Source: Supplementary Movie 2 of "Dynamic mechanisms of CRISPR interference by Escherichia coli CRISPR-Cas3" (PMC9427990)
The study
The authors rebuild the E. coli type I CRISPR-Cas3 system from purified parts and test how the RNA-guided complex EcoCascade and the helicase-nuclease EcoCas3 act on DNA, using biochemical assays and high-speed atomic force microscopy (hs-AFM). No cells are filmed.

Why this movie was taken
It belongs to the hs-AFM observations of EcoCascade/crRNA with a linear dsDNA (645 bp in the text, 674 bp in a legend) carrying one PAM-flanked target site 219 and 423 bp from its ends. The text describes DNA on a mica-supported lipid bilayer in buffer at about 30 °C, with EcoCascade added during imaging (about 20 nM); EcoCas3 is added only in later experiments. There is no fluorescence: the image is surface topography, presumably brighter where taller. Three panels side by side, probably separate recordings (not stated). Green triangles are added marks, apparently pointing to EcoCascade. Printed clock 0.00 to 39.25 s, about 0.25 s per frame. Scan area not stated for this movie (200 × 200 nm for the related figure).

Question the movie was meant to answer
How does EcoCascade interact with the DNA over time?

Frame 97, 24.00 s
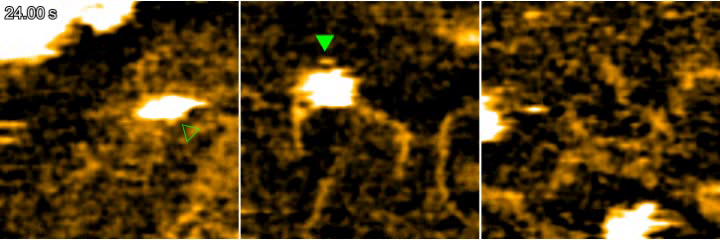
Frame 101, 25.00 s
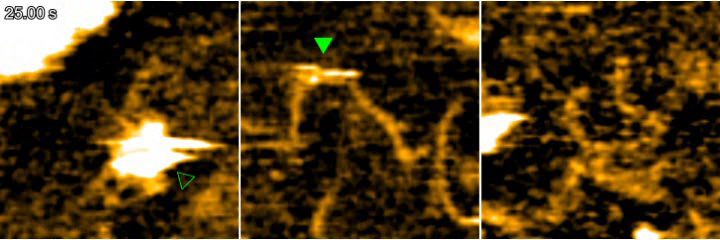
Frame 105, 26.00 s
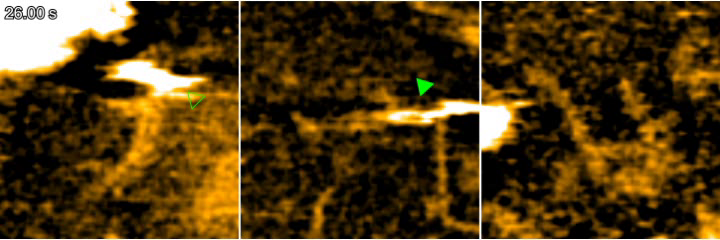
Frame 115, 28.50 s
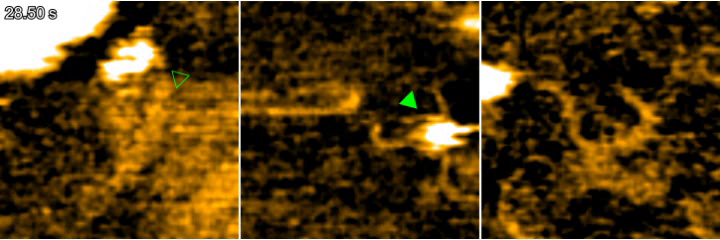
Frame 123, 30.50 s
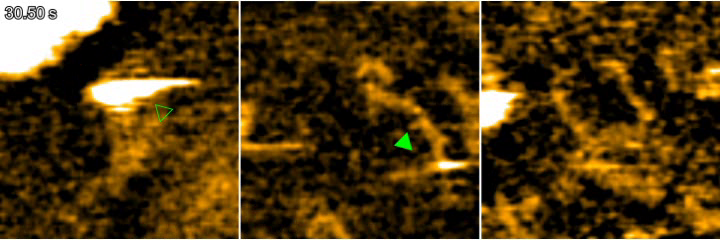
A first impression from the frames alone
A wandering or end-associated complex becomes a stable internal one on the same DNA. Seen: tall material reaches this DNA at 24.00 s, shifts, then lies at the upper visible end of one DNA arm from about 25.75 s. From 35.50 s (frame 143) it has a short arm above and a longer arm below, and it keeps both to 39.25 s. The authors' triangle changes from open to filled at about this time, with no stated meaning. Inference: this may be a search on one DNA, by short-range sliding or by repeated release and rebinding, that ends in capture at the target. The notes' simpler alternative is that the upper arm was always there and only became flat enough to see; faint earlier stubs favour it.

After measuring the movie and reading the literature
CRISPR complex wanders, then settles inside one DNA
In one filmed DNA molecule a CRISPR search complex arrives, shifts about for roughly ten seconds and then stays about two-thirds of the way along, as the authors' own legend says; how it got there, and whether it ever sat at the DNA's end, cannot be settled from this movie.

Cascade must find a short target on DNA and then lock on. The key test here, following both ends of this DNA from 25 to 39 s, cannot be done well: the early lower end is faint and in 15 of 16 final frames the arm runs out of the picture. There is no target-free movie. Everything below concerns one molecule.

What is seen: tall material lands at 24.00 s and jumps by up to 50 nm per frame. From about 25.5 s it sits high on the visible DNA, then moves down some 25-30 nm between about 28 and 32 s. In the last 16 frames it has one arm above (detected in 15 of 16 frames) and a longer one below (15 of 16). The nearby aggregate hardly moved, so this is not stage drift. Vertical scatter drops late, but the full frame-to-frame step does not, so 'settling' is modest.

The final geometry fits the target: the long-arm share is at least 0.63 and the upper arm about 75 nm, against 67 +/- 3% for the authors' target-bound complexes. R-loop formation is not visible.

The 'end-associated' stage is not shown. Stubs above the complex precede frame 143, and material lies above it even in frames 98-101. I first thought image flattening hid the upper arm. A check went partly against that: only rows 50-78 are darkened, not rows 30-48. A calibrated trace also shows the upper arm growing from 34-43 to 75 nm and the lower falling from 149-160 to 128-130 nm, as sliding predicts. But the early upper value is capped by the rows available, the early lower end is unsure, and the late one is cut off. So a shift toward the target, by sliding, hopping or exchange of complexes at frame 102 where two masses appear, is plausible; DNA moving along its own axis also remains possible.

The paper already says what this panel is. The legend defines open triangles as searching and closed ones as bound to the target; the text reports complexes running along DNA in Videos 1 and 2 and target binding over 10 s; Movie 1 and Fig 4b show it more clearly. Limited 1D search by a related Cascade has since been measured. One loose end is that the stay marked 'searching' exceeds all 494 non-target lifetimes in Supp Fig 16, which matters only if one complex was truly off target throughout. I give that 7%. The event is real and already reported; its route is unresolved.

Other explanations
A. Already at the target from about 25.5 s, DNA moving along its own axis (20%). FOR: complex and visible lower end both go down. AGAINST: early upper arm traced at 34-43 nm against 75 nm later (with the 46 nm cap); arm detected in only 1 of 12 frames in 127-138 when the rows are not dark, though bare DNA is also often missed.
B. One-dimensional sliding of one complex by about 25-30 nm to the target (20%). FOR: upper arm lengthens and lower arm shortens; DNA body stays at about x 131, y 152 while the complex moves. AGAINST: the early lower end is poorly detected (2 of 10, 1 of 7 frames) and the late one is cut by the frame, so the shortening may be noise; the far lower arm becomes more, not less, visible.
C. Release and replacement near frame 102. FOR: two tall masses in that one frame, then only the upper one. AGAINST: one molecule caught twice in a raster looks the same. It is one possible route within the best explanation, so it has no separate probability.
D. Tip pushing or the nearby aggregate (5%). FOR: the aggregate enlarges just before binding and lies close. AGAINST: the final site fits the target.

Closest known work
Nearest: PMC9427990 itself (source, opened): same event, labelled searching then target-bound; it differs only in lacking a position trace for this molecule. PMC10281945 (opened): St-Cascade binds by 3D diffusion and scans a limited stretch in 1D (170 ms mean binding) before R-loop formation; same kind of search, different Cascade and method. PMC5681550 (opened): hs-AFM on the same kind of bilayer; apo-Cas9 slides, Cas9-RNA searches by 3D diffusion. What is left as new: nothing established; only the possible roughly 9-10 s off-target stay.

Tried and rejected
First lower-arm trace reached the frame edge in every group and was discarded; the null-calibrated version replaced it but still reaches the edge in 4 of 10, 6 of 10, 1 of 4, 6 of 12, 2 of 4, 7 of 8 and 8 of 8 frames by period. Ridge test in rows 22-46: 4 of 10 frames in 103-112 against 48-70% in bare DNA, so it cannot show absence. My earlier statement that line darkening covers the place of the missing arm is withdrawn in part: it covers rows 50-78 only. My earlier statement that the lower arm did not shorten is withdrawn. Stage drift rejected. Frozen frames exist in the middle and right panels, not the left. A search for T. fusca Cascade work found nothing relevant.

